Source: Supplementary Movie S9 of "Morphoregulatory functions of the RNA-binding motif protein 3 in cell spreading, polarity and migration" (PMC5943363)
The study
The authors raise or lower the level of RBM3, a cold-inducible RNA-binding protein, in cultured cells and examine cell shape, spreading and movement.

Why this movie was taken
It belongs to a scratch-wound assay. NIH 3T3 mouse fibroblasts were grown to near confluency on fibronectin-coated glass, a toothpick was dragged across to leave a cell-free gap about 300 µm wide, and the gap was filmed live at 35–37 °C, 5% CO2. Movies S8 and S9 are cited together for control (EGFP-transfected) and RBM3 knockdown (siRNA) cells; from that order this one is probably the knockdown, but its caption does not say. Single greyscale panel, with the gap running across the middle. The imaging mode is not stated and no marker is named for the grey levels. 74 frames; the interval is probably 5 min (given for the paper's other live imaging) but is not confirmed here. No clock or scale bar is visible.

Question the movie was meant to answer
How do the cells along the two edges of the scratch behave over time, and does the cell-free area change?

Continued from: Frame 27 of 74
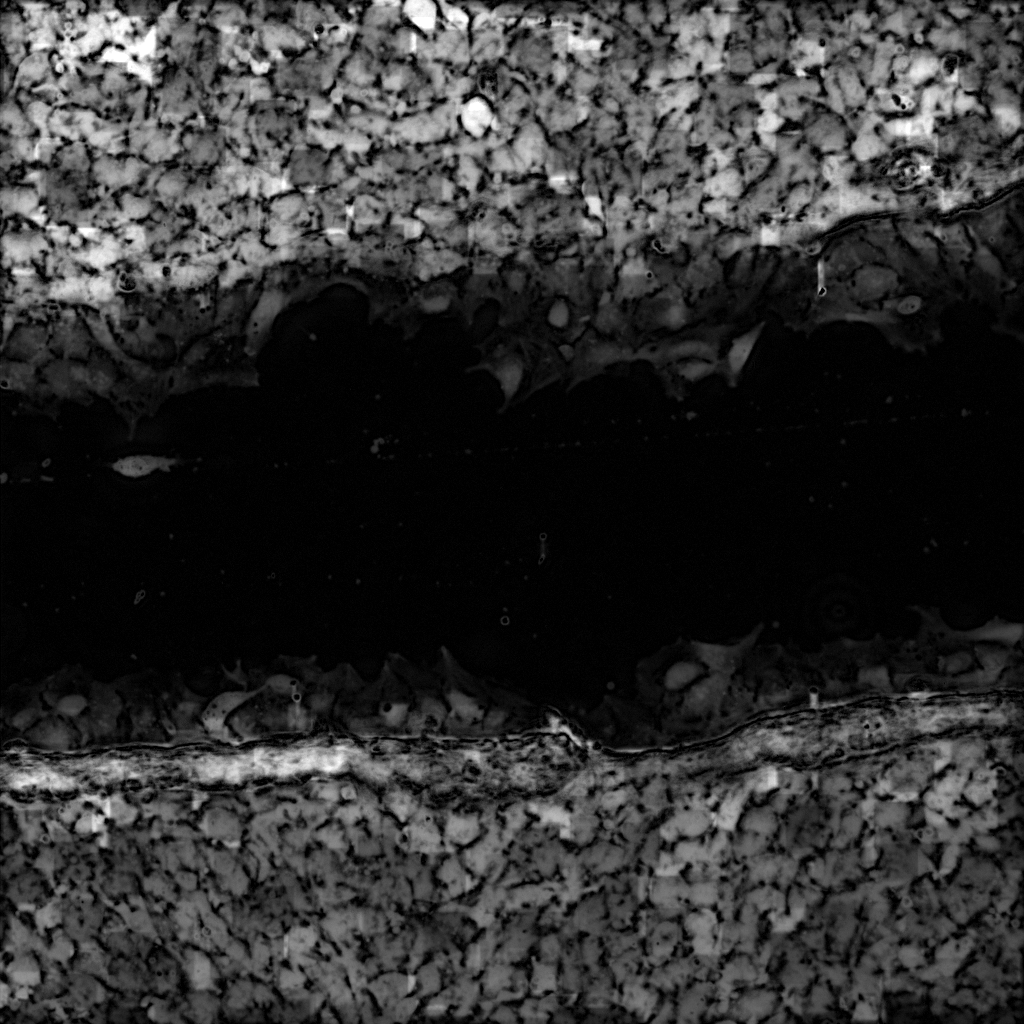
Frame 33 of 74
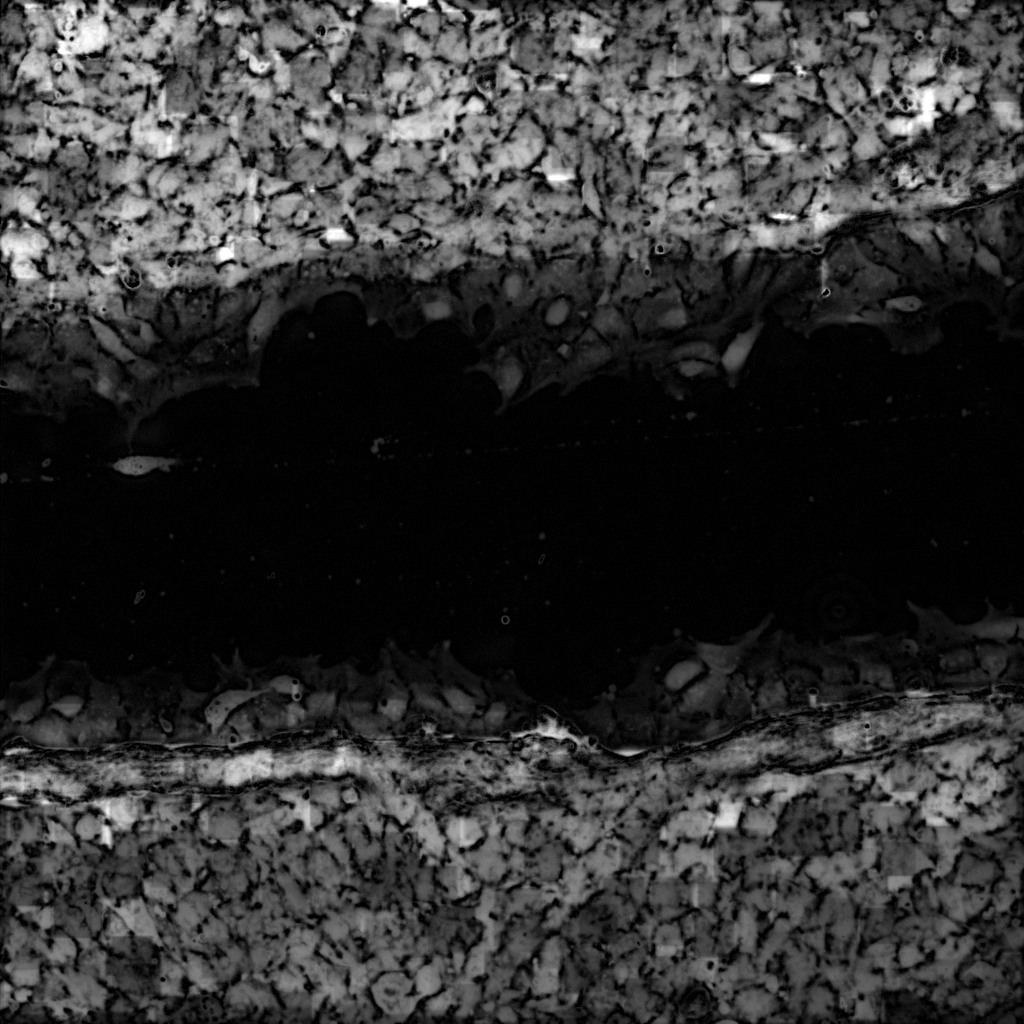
The fibroblasts are extending anchored edges again, and the lower front now gains ground along nearly half its length. Over what would be about 30 min, the process facing the isolated cell lengthens gradually until its thin tip almost meets it. That cell shows no clear movement or shape change in response, and contact is not resolved. Resumed tip growth suggests that actin assembly is outpacing retrograde flow, with new fibronectin adhesions probably securing each gain.

In the upper bay, a low lamella spreads inward beneath the arched rim, so the smooth curve breaks into smaller scallops, probably as new attachment points divide the taut edge. Along the lower margin, the far spikes sharpen, one tapered leader reaches slightly farther into the gap, and the low edge between them follows.

Behind the upper front, a dim, narrow cell becomes a bright spindle. Its body is probably thickening as it elongates and repolarises. The gap narrows by about 4% of its starting width but remains wide open, and RBM3's role is still untested.

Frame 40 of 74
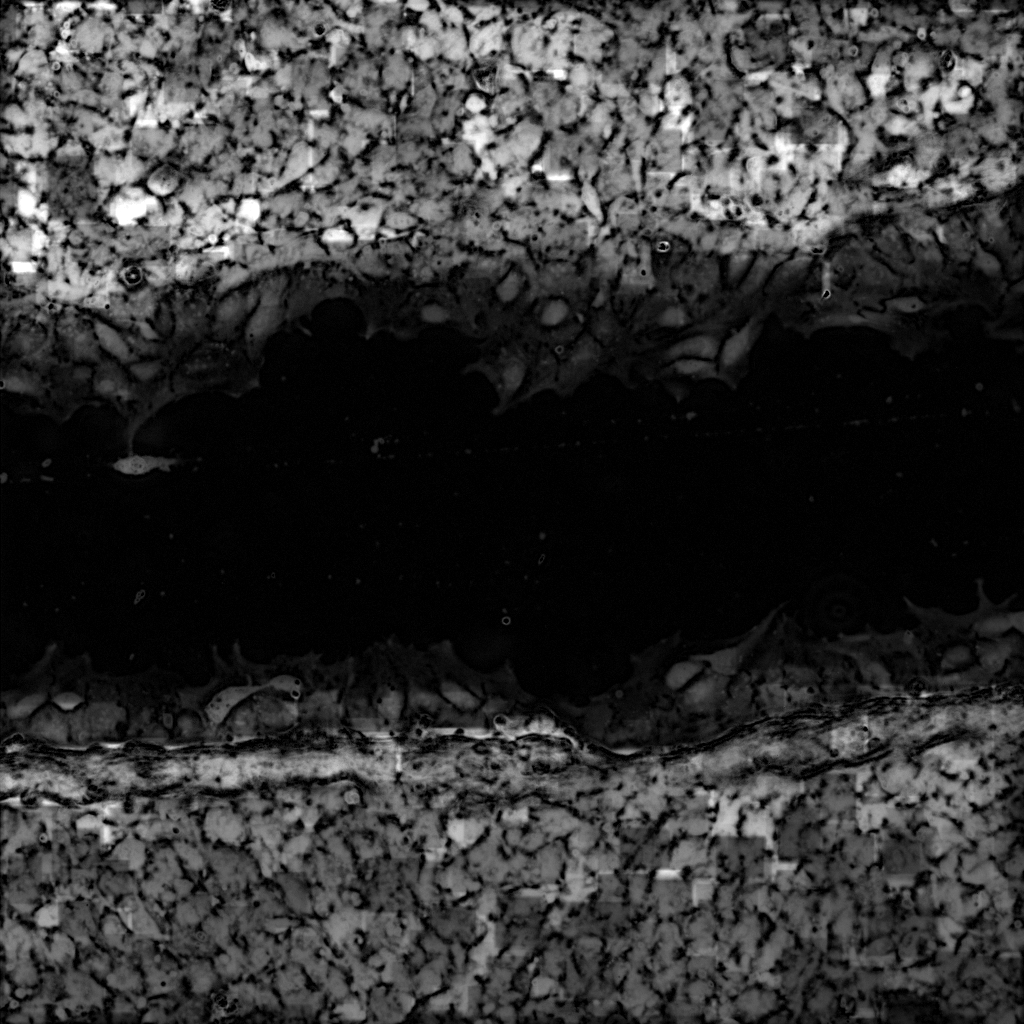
The upper leader has now closed the distance to the isolated fibroblast, so protrusion has bridged a small stretch of the gap without either cell body crossing it. Over what would be about 35 min, the process lengthens until its tip appears to meet the cell early in this interval, then holds there and thickens slightly. The isolated cell neither moves nor recoils, and its outline and spotted interior stay as they were before contact, so there is no visible response to being touched; a true junction is not resolved.

Elsewhere, leaders keep spreading. A compact cell at the upper front dims and broadens into a pointed, multi-tipped shape, probably flattening onto fibronectin. Along the lower margin, the tapered leader reaches farther and a new sharp spike rises nearby, while the ragged clump sinks almost flush with the band, favouring flattening or reintegration, though some loss remains possible.

Both fronts move forward a little, about 3% of the starting gap in all, leaving it wide open.

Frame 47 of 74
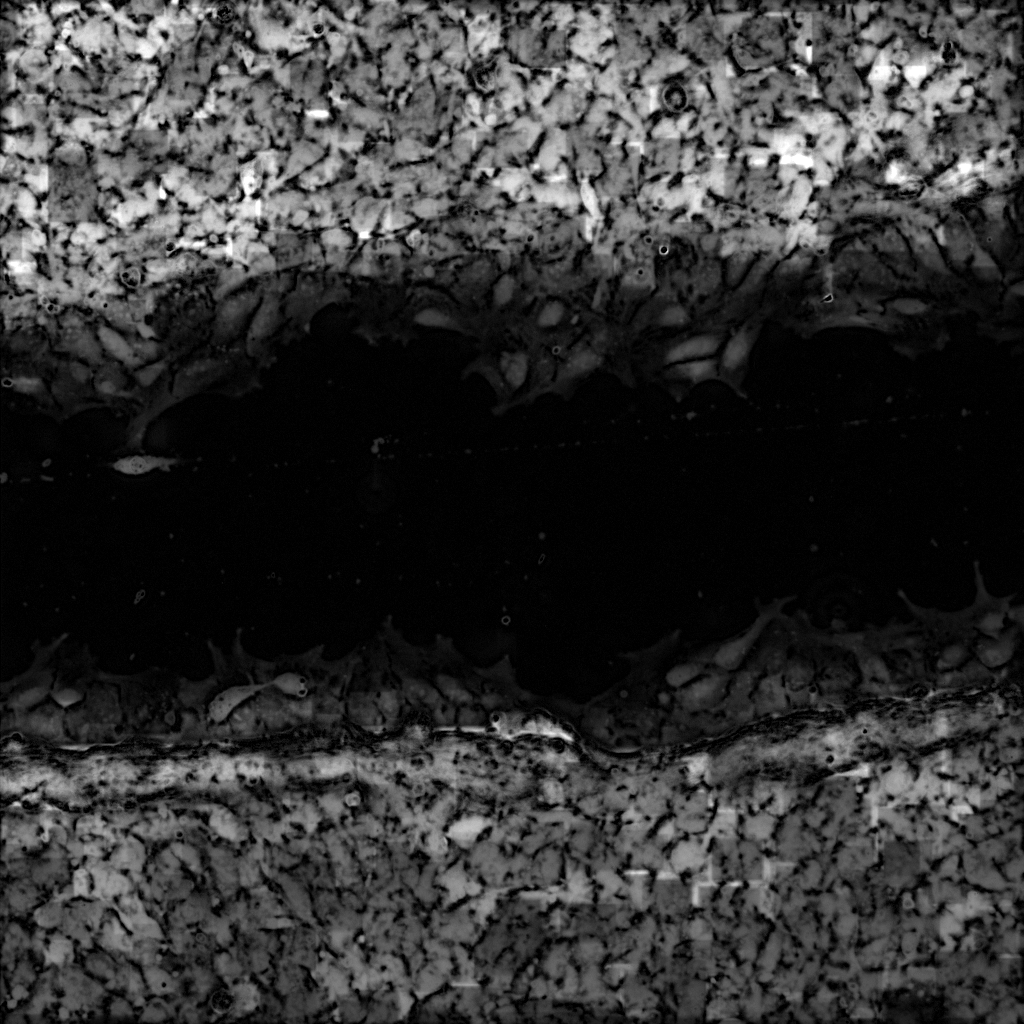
The leaders are now turning thin probes into broader anchored protrusions, and the lower margin contributes about twice as much advance as the upper. Over what would be about 35 min, the process abutting the isolated fibroblast thickens steadily into a ribbon while its tip gains no ground. Lamellar membrane and cytoplasm are probably filling in along a track already held by fibronectin adhesions. The isolated cell keeps its position and lens-like outline, so sustained contact still draws no visible response from it.

Along the lower margin, several spikes lengthen and broaden at their bases, and the tapered leader edges farther out. The concave edges between spikes persist, consistent with actomyosin tension between anchored tips. The heaped band behind them becomes thinner and less distinct, probably spreading into its sheet, although its remaining clump bulges again, so the earlier sinking was not a simple one-way reintegration.

At the upper bay, a low oval cell enlarges and stretches along the rim. Together these gains narrow the gap by about 3% of its starting width, leaving it wide open.

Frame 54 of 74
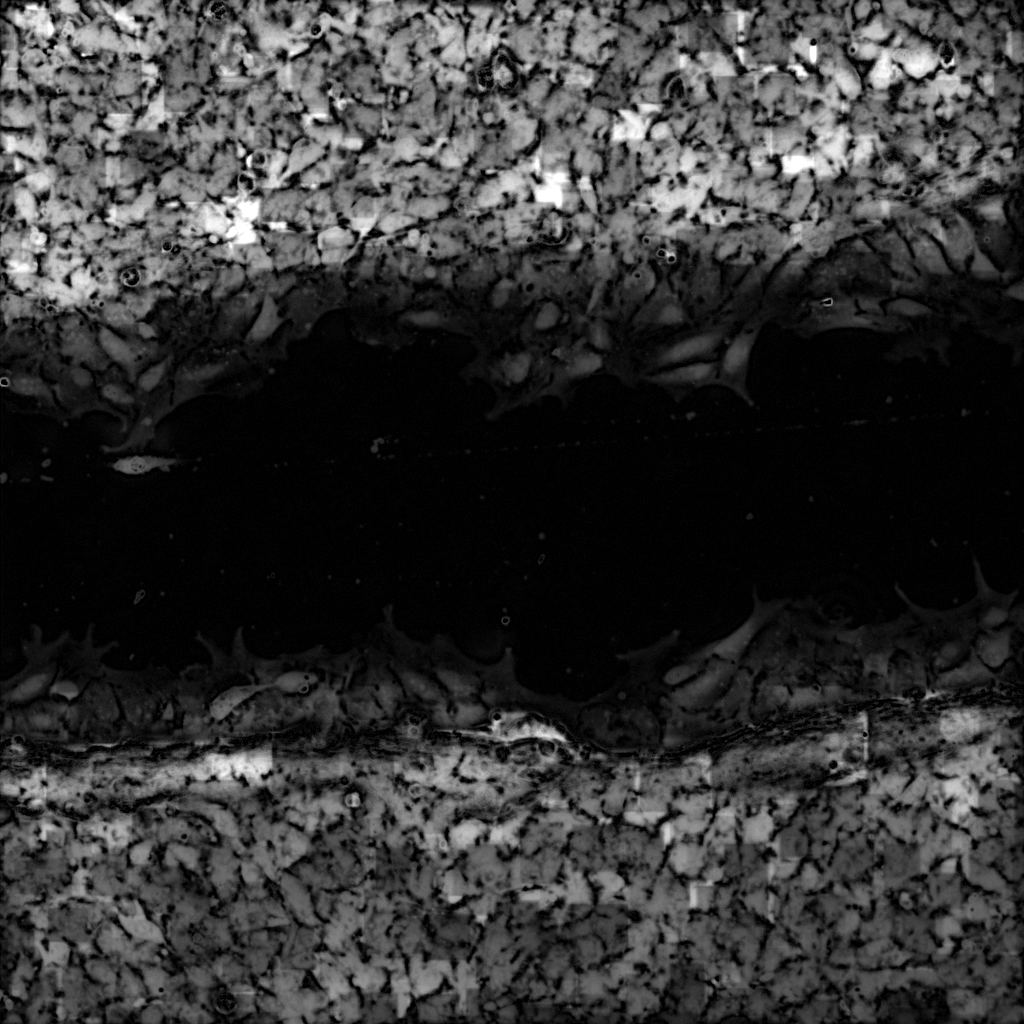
The leaders are now redirecting and branching their protrusions, while the gap keeps narrowing slowly, by about 3% of its starting width over what would be about 35 min. The process facing the isolated fibroblast gives up its end-on contact early in this interval: its tip swings aside and sends a short foot along that cell's flank, leaving a thin dark separation between them. Adhesive signalling or obstruction at the contact probably diverts actin assembly laterally. A neighbouring leader begins to send a second, shorter finger down beside it. The isolated cell changes neither position nor texture, so only the arriving cell shows a response.

On the lower margin, the tapered leader loses its bent tip and points more directly into the gap while its body thickens, probably as cytoplasm moves into an established front. Farther along, single spikes give way to clusters, consistent with several competing protrusion sites.

In the upper sheet, a pointed leader reaches slightly farther, and the low lamella beside its bay becomes more lobed and fringed. The oval cell on the other bay's rim dims and narrows, probably flattening.

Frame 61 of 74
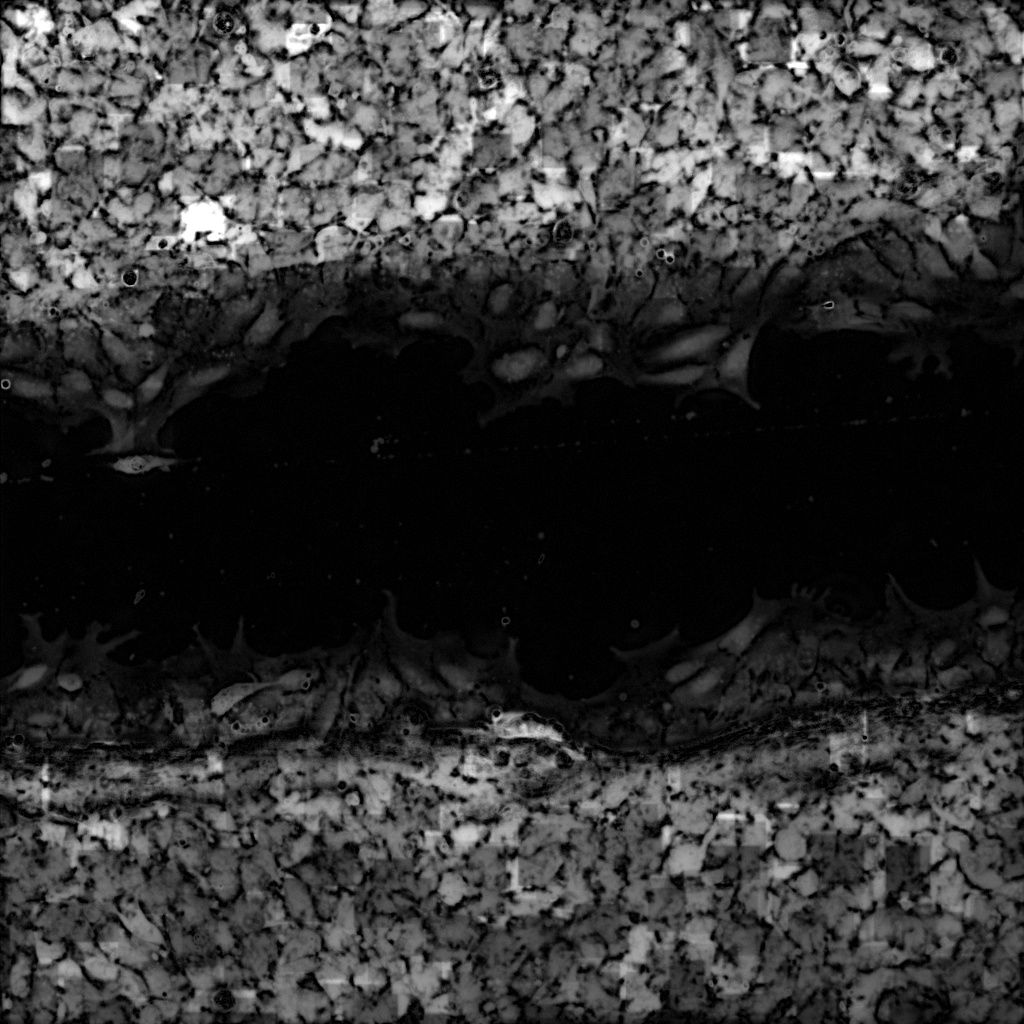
Two neighbouring leaders now converge on the isolated fibroblast and spread side by side along its flank, over what would be about 35 min. The finger from the second leader descends, meets the first leader's one-sided foot and widens into half of a shared stalk, with a straight seam marking the probable boundary between the two cells. The first leader then puts out an arm on the opposite side, so together they form a broad-stalked T. The arms lie along the isolated cell's flank without passing it, which supports lateral diversion of actin assembly at the contact. The foot also parallels the faint scrape line, however, so a groove or uneven fibronectin could be steering it instead. The isolated cell stays in place.

The low lamella in the far upper bay resolves into separate fingers. On the lower margin, one spike lengthens, a cluster sends out a longer branch, and short fingers appear beside the tapered leader. Local actin assembly probably continues while adhesions hold the concave edges between tips. The gap narrows by another 3% or so of its starting width; RBM3's contribution remains unresolved.

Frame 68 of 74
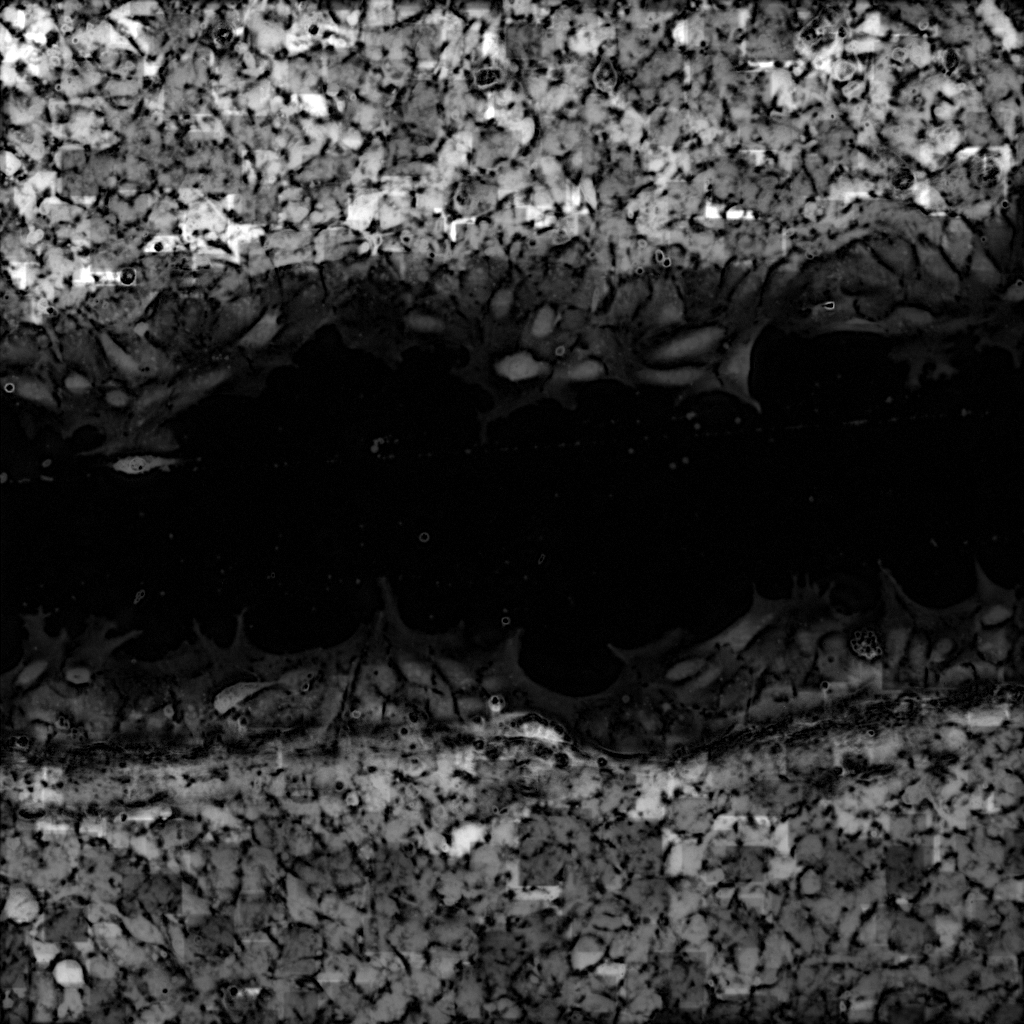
The two leaders facing the isolated fibroblast are filling in between their anchored arms, gaining more width than forward reach, while another upper leader makes this front's clearest advance. Over what would be about 35 min, the shared T broadens at its stalk and its concave flanks fill; on one side the edge straightens into a slope, and on the other the spreading lamella and its arm frame a small rounded opening. Actin assembly between existing adhesions probably extends this thin membrane, as in the earlier enclosed pocket. The isolated fibroblast still stays in place with the lamella stopped at its flank, which fits contact or the scrape line blocking advance. Late on, a spindle-shaped body behind the stalk dims and starts to shift toward it.

Near mid-front, a leader drives a thin spike straight into the gap, by about 5% of the starting width. Beside its base a cell body grows markedly brighter, probably thickening as it contracts or begins to round.

Along the lower margin, two spikes lengthen modestly, and the deep bay acquires a smoother arc, as expected if actomyosin tension tightens an edge held at its corners. The clump shrinks again, through spreading or loss. A cluster of small round bodies rises from the heaped band among nearby cells; it could be a blebbing cell or debris. The gap remains wide open.

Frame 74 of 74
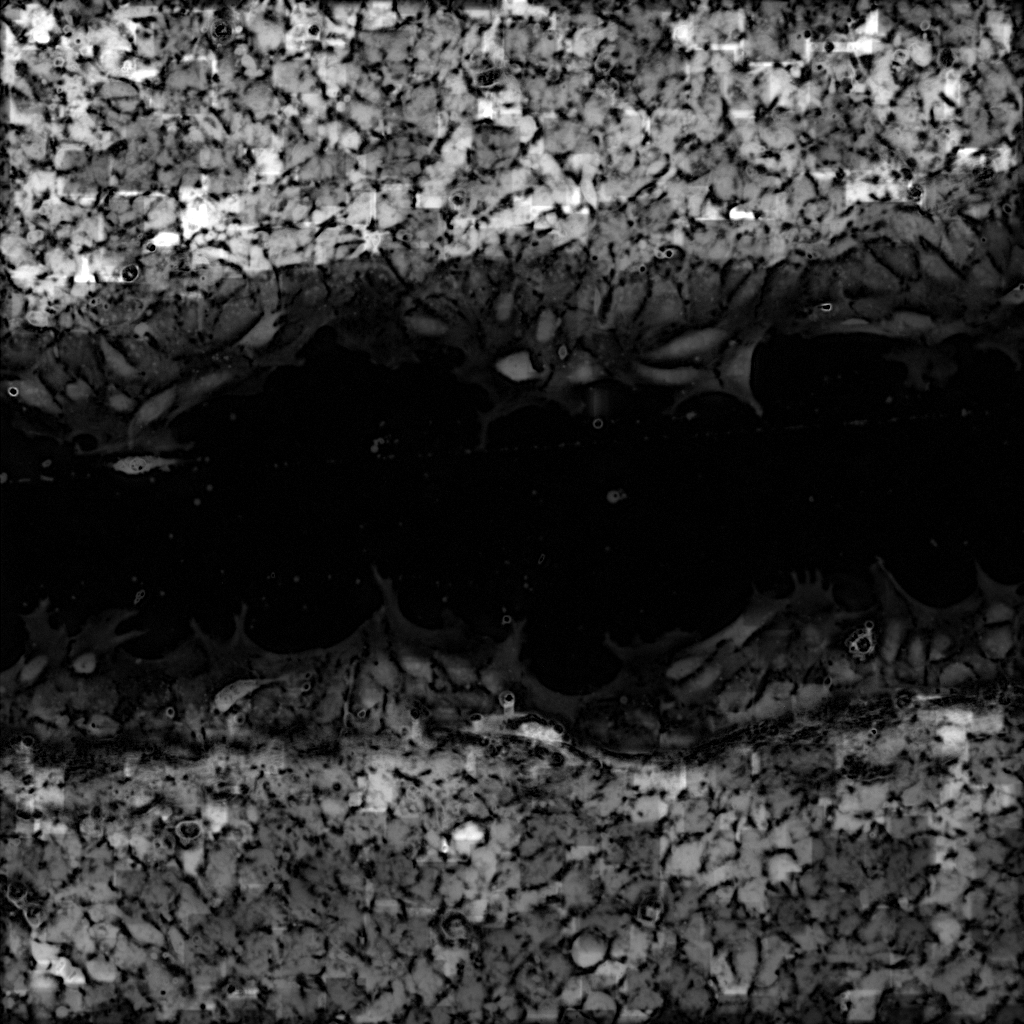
Behind the T-shaped protrusion, a cell body now follows its leading edge, a step that protrusion mostly outpaced earlier. Over what would be about 30 min, a dim oblique streak becomes a bright tapered spindle, moves about 3% of the starting gap width toward the isolated fibroblast and sends a curved extension into the stalk. Its thick, probably nuclear region is likely being drawn forward by actomyosin, though rear release is not visible. The lamella still stops at the isolated cell, which stays in place, while the rounded opening beside it shrinks to a small hole as the surrounding membrane spreads inward.

The mid-front spike slows as its tip comes up to another faint dotted line on the glass, and the bright cell beside it becomes still more compact. On the lower margin, the short fingers already present are carried forward on a broadening lobe, making a many-tipped fan consistent with several actin-driven protrusions sharing one lamella. The granular body persists there, still unidentified.

After a probable six hours, spreading and branching have narrowed the gap by about a quarter, with the lower front supplying somewhat more than half of this. Whether RBM3 loss slows closure requires comparison with confirmed controls.

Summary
NIH 3T3 fibroblasts released from crowding extend actin-driven protrusions onto fibronectin, anchor them and then bring up the cell body. The mechanism is known from other work; no molecule is labelled here. If frames are 5 min apart, the movie covers about six hours. Low cells already lay beyond both heaped margins at frame 1. By frame 23 (about 1.8 h), the upper heap had largely merged into its sheet and leaders had filled openings behind the front. Frames 25–27 showed little change apart from a loss and recovery of focus or signal. From about frame 27, both fronts advanced slowly and steadily, closing about 3% of the starting gap every 35 min. An upper leader reached the isolated fibroblast by about frames 34–36 (2.8–2.9 h), lost its end-on contact near frame 50 and spread along that cell's flank. A second leader joined it from frame 58, building a shared T, and a cell body followed from frame 66. Protrusions generally led and bodies lagged, with concave edges persisting between anchored tips.

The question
The movie answers the question clearly for this one field. Cells at both edges spread, send out points and branches, and advance unevenly; neither front retreats overall, and the opposing sheets never meet. The cell-free strip narrows by about 27% from frame 1 to 74, with the lower edge supplying nearly 60% of the gain, most of it after frame 27. The upper edge moves least along its taut bays and flat stretches.

Movie S8, probably the control, starts with a wider gap and cells barely past the margins. Over its first 74 distinct frames its gap narrows by about 38%, roughly twice the distance closed here if magnification is equal, as the similar grain of the sheets suggests. That direction fits slower closure after RBM3 knockdown. However, the conditions and frame intervals are unconfirmed, the starting stages differ and there is one field of each, so an RBM3 effect is not established. S8 also shows early settling of the heaped margin, pointed leaders and concave arcs, so none of these is specific to this movie.

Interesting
First, the isolated fibroblast stays on the faint scrape line throughout without visibly responding, while the arriving leaders spread sideways there (frames 50–74). This could be contact inhibition of locomotion, in which a cell stops continuing in the same direction after contact (PMC4509518), or guidance by a groove or altered fibronectin. A second leader's spike also slows as it reaches another dotted line, with no cell there (frames 68–74), which favours the line; but in S8 leader tips pass similar lines, so lines are not absolute barriers. The diversion is clear; its cause is uncertain. Fibronectin staining, and scratches with and without a line or an isolated cell, would separate these.

Second, smooth concave arcs persist between pointed tips on both fronts. Tension between adhesions may restrain advance. The shape is clear, but it does not by itself prove strong contractility: patterned U2OS cells form inward arcs even without myosin IIA-driven contractility (PMC8391736). Image paxillin and F-actin, cut an arc by laser, or inhibit myosin II and measure closure.

Third, several cells behind the upper front become spindles lying along or oblique to the margin rather than pointing into the gap (frames 54 and 74). This may reflect alignment with edge tension or poor polarisation. I am moderately sure of the orientation and unsure of the cause. Measure Golgi and nuclear orientation in control, knockdown and rescued cells.

